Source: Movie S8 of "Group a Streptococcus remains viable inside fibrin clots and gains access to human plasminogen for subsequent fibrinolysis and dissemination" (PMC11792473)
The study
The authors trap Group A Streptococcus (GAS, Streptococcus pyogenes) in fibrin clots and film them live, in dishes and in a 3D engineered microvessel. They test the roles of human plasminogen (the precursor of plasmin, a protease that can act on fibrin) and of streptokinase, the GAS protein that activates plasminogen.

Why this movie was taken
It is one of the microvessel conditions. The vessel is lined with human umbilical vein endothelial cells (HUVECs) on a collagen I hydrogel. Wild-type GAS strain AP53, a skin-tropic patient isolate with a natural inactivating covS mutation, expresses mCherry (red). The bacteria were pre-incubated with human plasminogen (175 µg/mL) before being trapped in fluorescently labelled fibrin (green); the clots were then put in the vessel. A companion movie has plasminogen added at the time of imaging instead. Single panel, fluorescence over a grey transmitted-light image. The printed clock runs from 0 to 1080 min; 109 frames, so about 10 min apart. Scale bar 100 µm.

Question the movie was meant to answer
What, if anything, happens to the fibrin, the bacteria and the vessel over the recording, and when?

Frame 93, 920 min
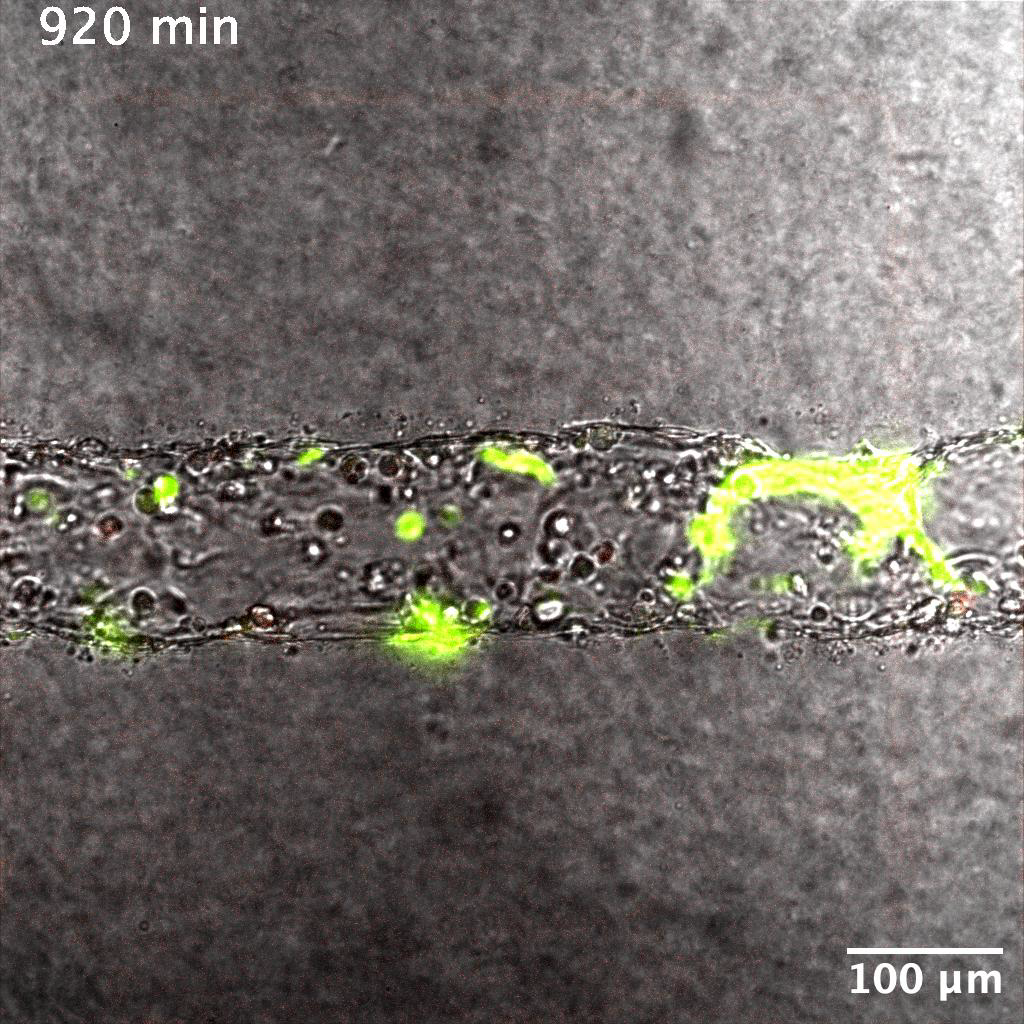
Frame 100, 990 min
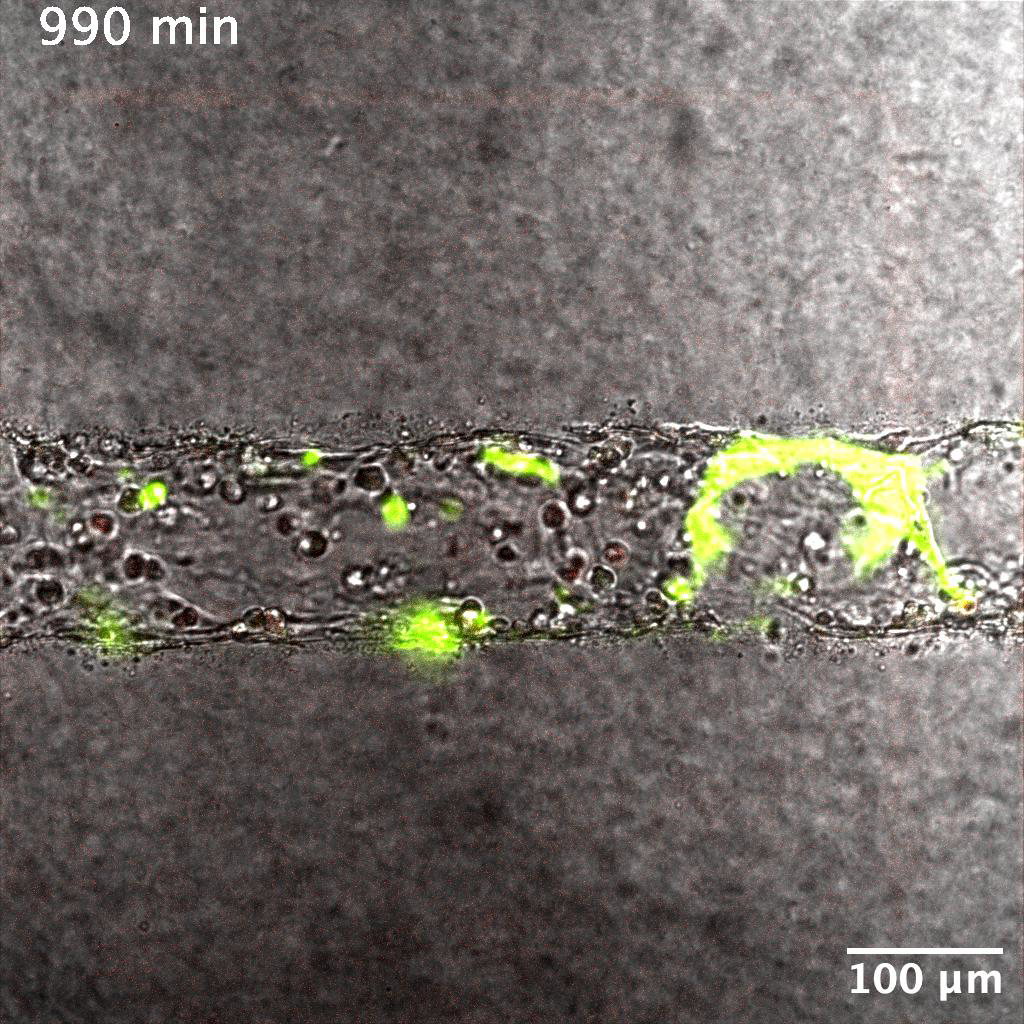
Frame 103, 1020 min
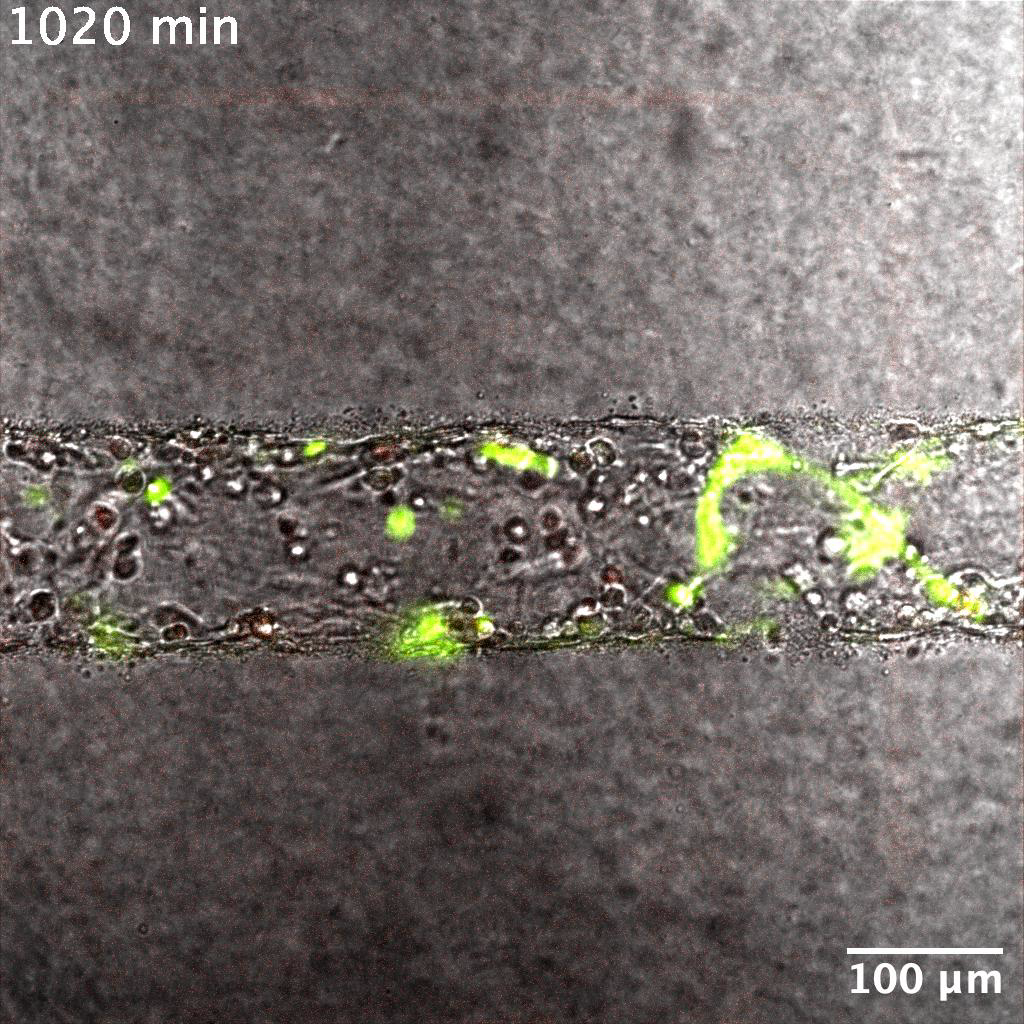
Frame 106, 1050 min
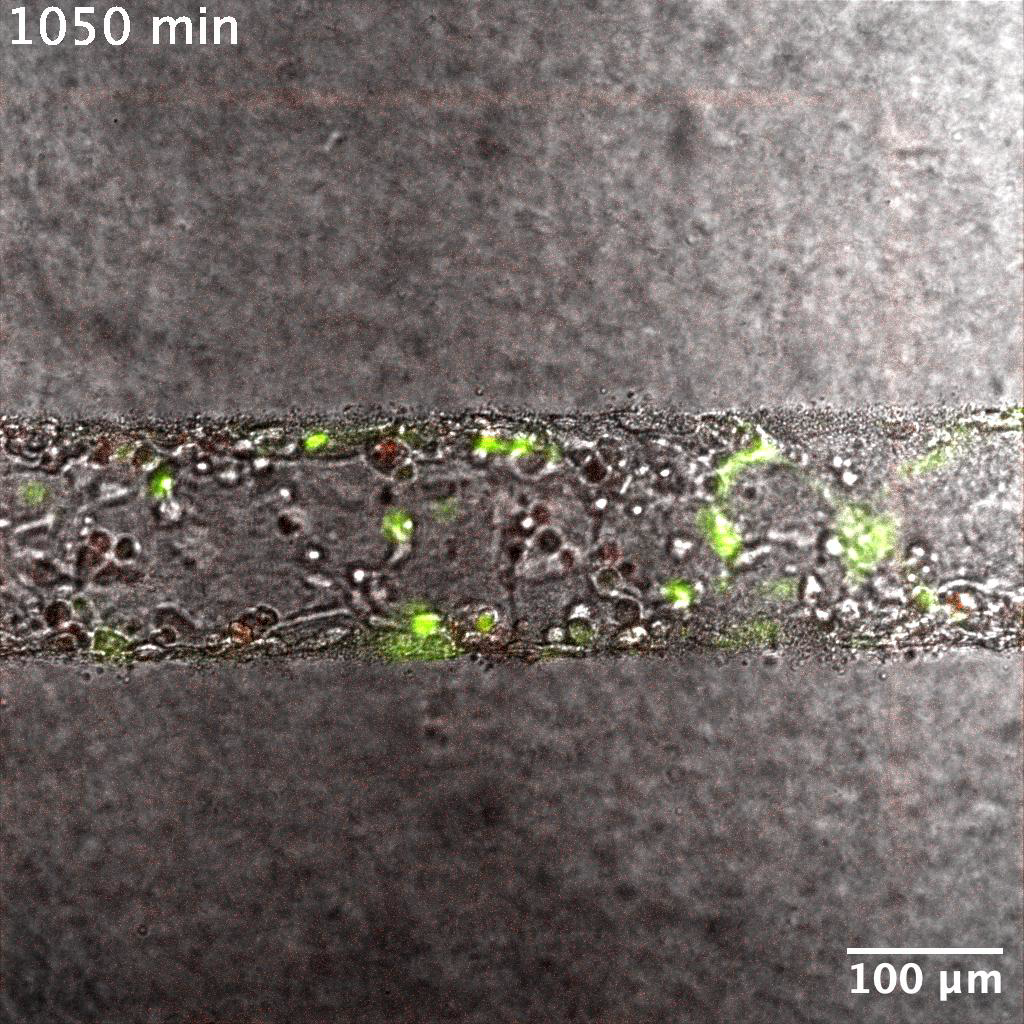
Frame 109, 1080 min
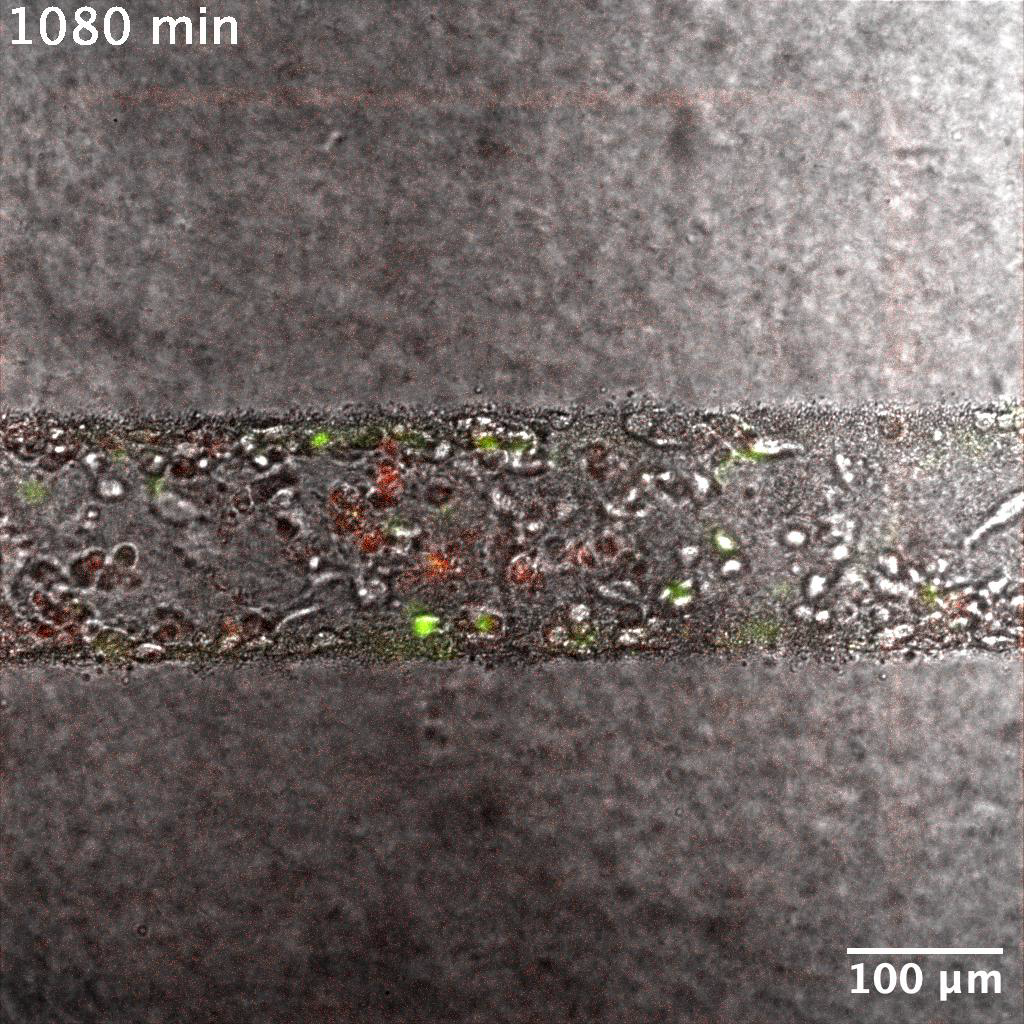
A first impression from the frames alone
Fibrin that was stable for about 16 hours is lost along the whole imaged vessel within roughly 100 min, including pieces hundreds of µm from the first failure. Seen: total fibrin signal does not fall from 130 to about 980 min, then bright area drops to about 5% by 1080 min. The wall clot, roughly 300 µm from the failing corner, is already declining after 960 min, and isolated small pieces dim by 1040-1050 min. Inference: near-simultaneous loss in separated pieces points to a diffusible lytic activity crossing a vessel-wide threshold, such as accumulated streptokinase or exhausted plasmin inhibitors, and not to each piece being cleared by its own trapped bacteria. Positive feedback through new plasminogen-binding lysines could sharpen the switch. An alternative is that spreading bacteria reach each piece separately.

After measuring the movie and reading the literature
Scattered fibrin pieces dissolve together after sixteen hours
In an artificial blood vessel seeded with fibrin-trapped strep bacteria, separate fibrin pieces hundreds of micrometres apart stay intact for about 16 hours and then dissolve within about the same hour and a half, but the movie does not show whether a shared dissolved enzyme or bacteria emerging everywhere at once is responsible.

The observation holds; the proposed cause is not established. In this vessel, fibrin carrying trapped Group A Streptococcus keeps a nearly constant total signal to 960 min and has 8% left at 1080 min, with steady gel brightness. All 14 measured regions, about 10 separate pieces, reach half their signal between 1014 and 1076 min, and order does not follow distance from the failing right corner. Saturation may hide slow early loss, and a few dots remain.

Delayed, steep loss also occurs in 4 of 4 other wild-type movies opened. The companion vessel loses about four fifths in an hour along the field. One dish clot loses only part. In the streptokinase-mutant dish the signal barely drifts, and in the mutant vessel fibrin remains in Fig 9C.

The reader inferred a diffusible lytic activity. The needed tests, a plasmin substrate, an inhibitor, and bacteria-free fibrin at a distance, cannot be run on the movie. What can be tested is whether visible bacterial grain arrives first. Along the walls it usually does: grain reaches half its rise before fibrin reaches half its loss in 13 of 15 bins. That counts against lysis acting far ahead of bacteria.

Around individual pieces the answer is different but weaker. In 7 of 10 rings no sustained grain rise is detected by the time half the fibrin is gone. One piece has an earlier transient rise. Two wall pieces begin to lose fibrin about 40 min before grain is detectable, then gain it. Absence of grain is convincing only where the test later turns positive, which is at the mid-lumen bead and its adjacent faint neighbour. The bead fades in smooth fluid and grain and red signal come in the last frames. The companion vessel is mixed: grain later in 5 bins, earlier in 3, unmeasurable in 6.

Taken together, bacteria seem to emerge throughout the vessel at about the time that fibrin is lost. A shared soluble activity is plausible and probably contributes at the bead, but equal lags in independently seeded pieces fit most of the data, and local help at the walls is likely. Threshold, inhibitor exhaustion and lysine feedback remain untested.

The source paper reports the lysis, its lateness and its streptokinase need, but not piece-by-piece timing. The nearest opened paper, PMC8230121, already plots a lag followed by loss of most fibrin within 20 min. What is left as new is the timing across separate pieces in one vessel, and a single clean site where fibrin faded before visible bacteria arrived.

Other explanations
(1) Each piece dissolved by its own trapped bacteria, synchronised by a common start and similar lag: about 30%. For: bacteria were mixed into the fibrin and wall grain blooms across the whole field at about 1010-1040 min. Against: pieces of very different size go together; weak evidence only. 
(2) A bacterial front touching pieces one by one: about 15%. For: 13 of 15 wall bins have grain before half-loss; the top right, where the big clot fails, has grain at 950-980 min; elongated piece rises first. Against: no distance order; bead fades before grain; both wall clots start to fall about 40 min before grain is detectable. Local help at walls and at the right corner is likely. 
(3) Endothelial death or host proteases: about 3%. Against: in the mutant vessel fibrin persists while endothelium degrades (caption and Fig 9C). 
(4) Bleaching, focus or pH quenching of the dye: about 2%. Against: flat total for about 14 h, steady gel brightness, physical break-up of the big clot. Late acid dimming of intensity is not excluded.

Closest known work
Nearest: PMC8230121 (opened in parts). Same strain, dish clot; fluorescence begins to fall at 2 h and most is lost in the next 20 min, plotted, and absent without streptokinase. Same: lag then abrupt loss. Differs: one clot, bacteria added outside, no vessel or separate pieces; it frames activation as localised at the bacterium. 
PMC11792473 (source, opened): same event and streptokinase need; no per-piece timing. 
PMC5501595 (opened in parts): streptokinase and other activators in plasma, a lysis front moving through one continuous clot after a lag; no bacteria. 
PMC5268773 (opened in parts): purified GAS streptokinase lyses fibrin with plasminogen; no cells or imaging. 
PMC7948469, PMC3701706, PMC11589678: abstracts in search only. 
Left as new: per-piece timing in one vessel, no distance order, and one bead fading before visible bacteria.

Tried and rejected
Against my reading: wall grain leads fibrin half-loss in 13 of 15 S8 bins; elongated piece shows grain at 970 min before loss at 1020; without gel normalisation the left bead (1010) and left foot (1040) also cross the threshold between fibrin t90 and t50; S7 is 5 later, 3 earlier, 6 unmeasurable; S1 loss is partial. 
Ring z falls below baseline at the bead, so a weak early rise could be masked; red in the bead ring creeps up from 7.9 to 11.9 over frames 99-107 before jumping to 21.6, and a slower creep is seen in all rings and the gel, so it is probably background. The three fibrin-free control patches stay below threshold, last z -1.6 to 1.8 (normalised), which also shows that absence of grain is common and not by itself strong evidence. 
Whole-lumen grain maps were dominated by cells and codec noise. Soluble green haze was small and erratic, 2.1-3.6 units.

